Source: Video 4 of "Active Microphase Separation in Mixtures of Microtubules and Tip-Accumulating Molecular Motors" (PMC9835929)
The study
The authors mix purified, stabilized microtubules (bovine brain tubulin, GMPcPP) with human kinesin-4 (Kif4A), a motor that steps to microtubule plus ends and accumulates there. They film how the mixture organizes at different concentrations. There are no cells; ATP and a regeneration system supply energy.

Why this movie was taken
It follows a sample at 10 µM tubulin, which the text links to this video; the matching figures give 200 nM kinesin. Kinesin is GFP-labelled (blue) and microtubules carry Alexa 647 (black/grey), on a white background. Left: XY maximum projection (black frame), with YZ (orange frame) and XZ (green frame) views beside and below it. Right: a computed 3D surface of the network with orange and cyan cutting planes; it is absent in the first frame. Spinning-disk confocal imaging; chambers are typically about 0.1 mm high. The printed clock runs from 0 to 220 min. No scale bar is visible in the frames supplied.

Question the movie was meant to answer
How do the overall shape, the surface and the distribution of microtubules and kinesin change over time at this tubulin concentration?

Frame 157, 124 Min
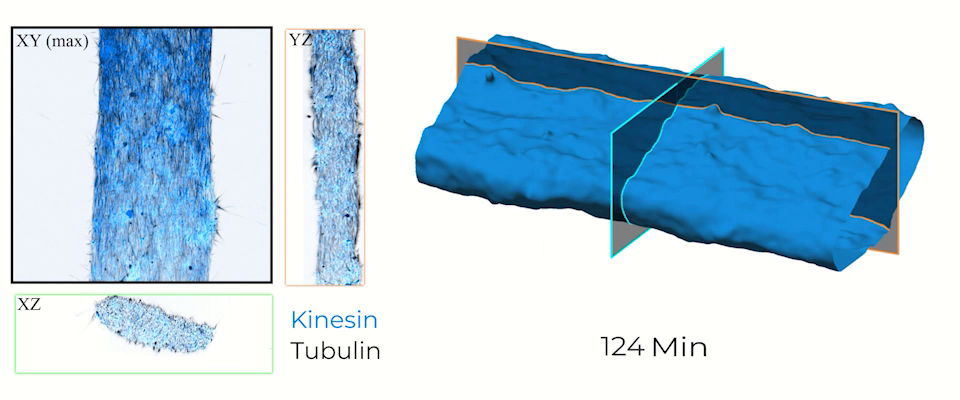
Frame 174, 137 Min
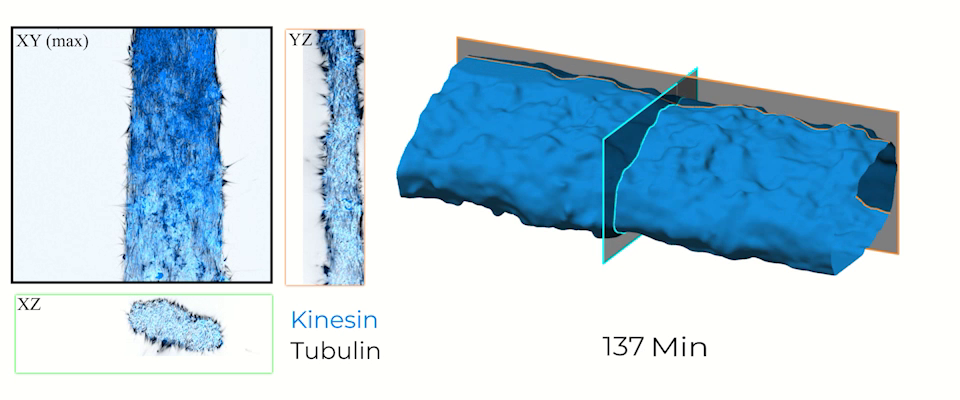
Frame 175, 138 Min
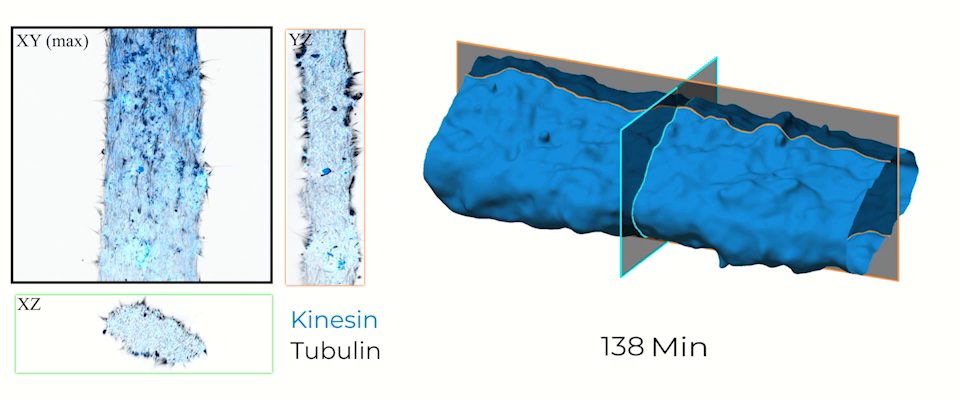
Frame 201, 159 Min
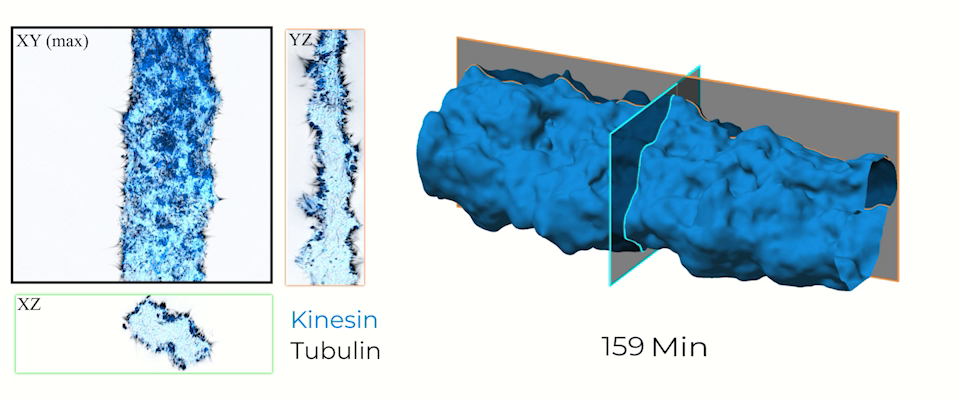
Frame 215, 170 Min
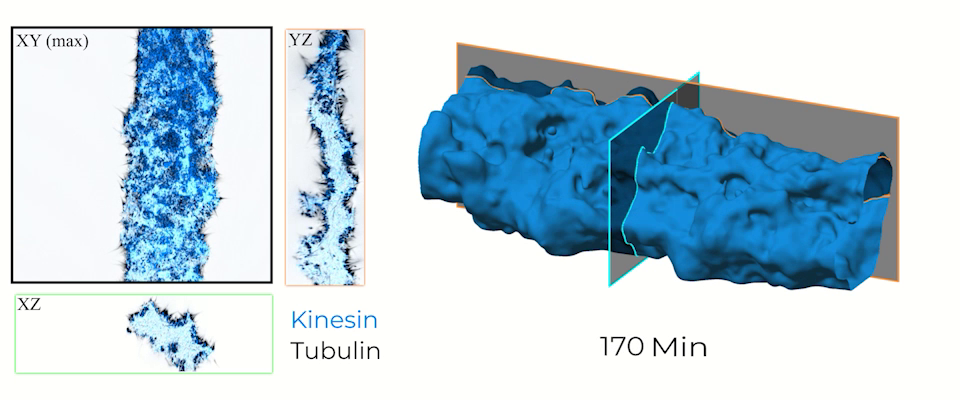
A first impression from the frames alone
A body that was rounding up reverses course and roughens, as if its effective surface tension changed sign. Frames: until about 137 min the slab narrows, thickens and becomes rounder, with only shallow lengthwise relief. From about 145 min bumps and pits multiply over the same trackable stretch while narrowing slows to about 2% in 11 minutes. Inference: early contraction acts like a positive surface tension. Once filaments turn outward, sorting favours more motor/filament interface, so added area pays off and the surface becomes unstable. Passive phase separation would normally smooth the body. Alternatives are a rim outgrowing a shrinking core, uneven local pulling, or partly noise in the reconstruction.

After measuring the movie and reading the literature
Contracting filament gel rounds up, then roughens
In this one filmed sample, a gel of microtubules and kinesin-4 first contracts into a smooth rounded body and then becomes bumpy and pitted while still losing volume; this is real, but it is already a main result of the source paper.

Tests that would decide the proposed cause could not be run: no movie depletes ATP during roughening or measures force, and raw stacks are unavailable. What follows is firm on the shape change and open on its cause.

A mixture of microtubules and the plus-end-accumulating motor kinesin-4 contracts into a slab, rounds into a cord and then turns bumpy. The cross-section's aspect ratio falls from 6.4 to about 1.8 by 146 min, its circularity peaks near 146-148 min and then declines, and width stops falling by about 154 min. In the uninterrupted take from 138 to 170 min, four of four measured edges of this one sample roughen, by 1.1-1.7 times on the weakest and over three times on the strongest, at four mask settings. The movie duplicates frames and changes field or display at frames 141, 157, 175 and 217, so only within-take change is relied on. Roughening seems to start around 130-137 min, overlapping the rounding, rather than as a clean reversal at 145 min.

The source paper reports this as a main result. It names the two stages, plots volume falling and surface area passing a minimum near 123 min, and shows surface images, interior-to-surface flux and loss of surface-normal correlation. It finds roughening again at 40 uM, and one body in Video 5 shows it by eye. Videos 2 and 6 could not settle absence or onset.

The phrase 'surface tension changed sign' was not found in the paper. It is a fair analogy but untested. I think a surface layer of outward filaments keeps recruiting material while the core shrinks, and the surplus layer bends; this is inference built on the paper's flux data. Several measurements temper it. My raw-panel area proxy rises only 3-7% over the take while the section loses 10-12% of its area, and the cross-section perimeter falls, so crumpling of a nearly fixed surface explains part of it. Against pure lengthwise squeezing, tracked texture shortened only about 3%. Growth does not favour an exponential over a straight line consistently, and the window holds too few periods to show a selected wavelength. Rim tubulin gathers in hollows late, but early rim brightness predicted later deformation in none of ten low-powered tests. Edge roughness in the projection also declines after 180 min.

Contraction followed by buckling is known in actomyosin sheets. The finding is real, already published and relabelled; interest is low.

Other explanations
1. Effective tension turns negative as a distinct mechanism, about 0.12. Needs a tension or force measure, a selected wavelength and exponential early growth. Run: growth law does not decide (exponential fits better on XY left in 4 of 4 masks, linear on XY right in 4 of 4, YZ mixed); wavelength about 46-60 px in a 225 px window has too few periods. Against: roughening overlaps rounding, no sharp switch. Not run: force, ATP depletion.
2. Surface of nearly fixed area crumpling on a shrinking core, about 0.2. For: area proxy rises only 3-7% while section area falls 10-12%; XZ perimeter falls 1-5%. Against: area grows clearly over 123-207 min in the paper; tracked axial texture shortens only about 3%, nearly all before 143 min, so lengthwise squeezing is small.
3. Local pulling or inverted-aster nucleation setting pits through preferred curvature, about 0.15. For: late link between rim tubulin and concavity, cavities in Fig. 4e-g. Against: no rim precursor in 0 of 10 lagged tests; hollows could concentrate signal geometrically.
4. Reconstruction, display or crop artefact, about 0.03. Against: 4 of 4 raw-panel edges within one take at 4 mask settings.

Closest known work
PMC9835929 (source, opened): same sample, same observation, quantified. Nothing new is left in the observation; only the tension-sign wording is additional, and it is untested. PMC6018151 (passages opened): contracting actomyosin sheets buckle at the periphery; same in contraction followed by shape instability, different in being thin elastic sheets without an outward filament layer. PMC4764591 (passages opened): microtubule networks contract and densify at edges in Xenopus extract; the passages read do not report roughening. PMC13490374 (abstract only): bacterial turbulence drives droplet interface waves. Searches for negative active tension gave no direct match, which is not evidence of absence.

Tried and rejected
Fixed darkness masks across frame 175 leak and were discarded. YZ right edge at 127-136 min is clipped. Axial texture tracking before 174 min matched poorly (mean NCC about 0.6) and is not used; in 175-215 it shows about 3% shortening, with a 2% synthetic control recovered. Rim brightness as precursor of pits: 0 of 10 lagged tests beat the shift null (all p 0.12 or more). Exponential versus linear growth: undecided. Wavelength selection: too few periods. XZ perimeter as evidence of area growth: came out against, falling 1-5%.

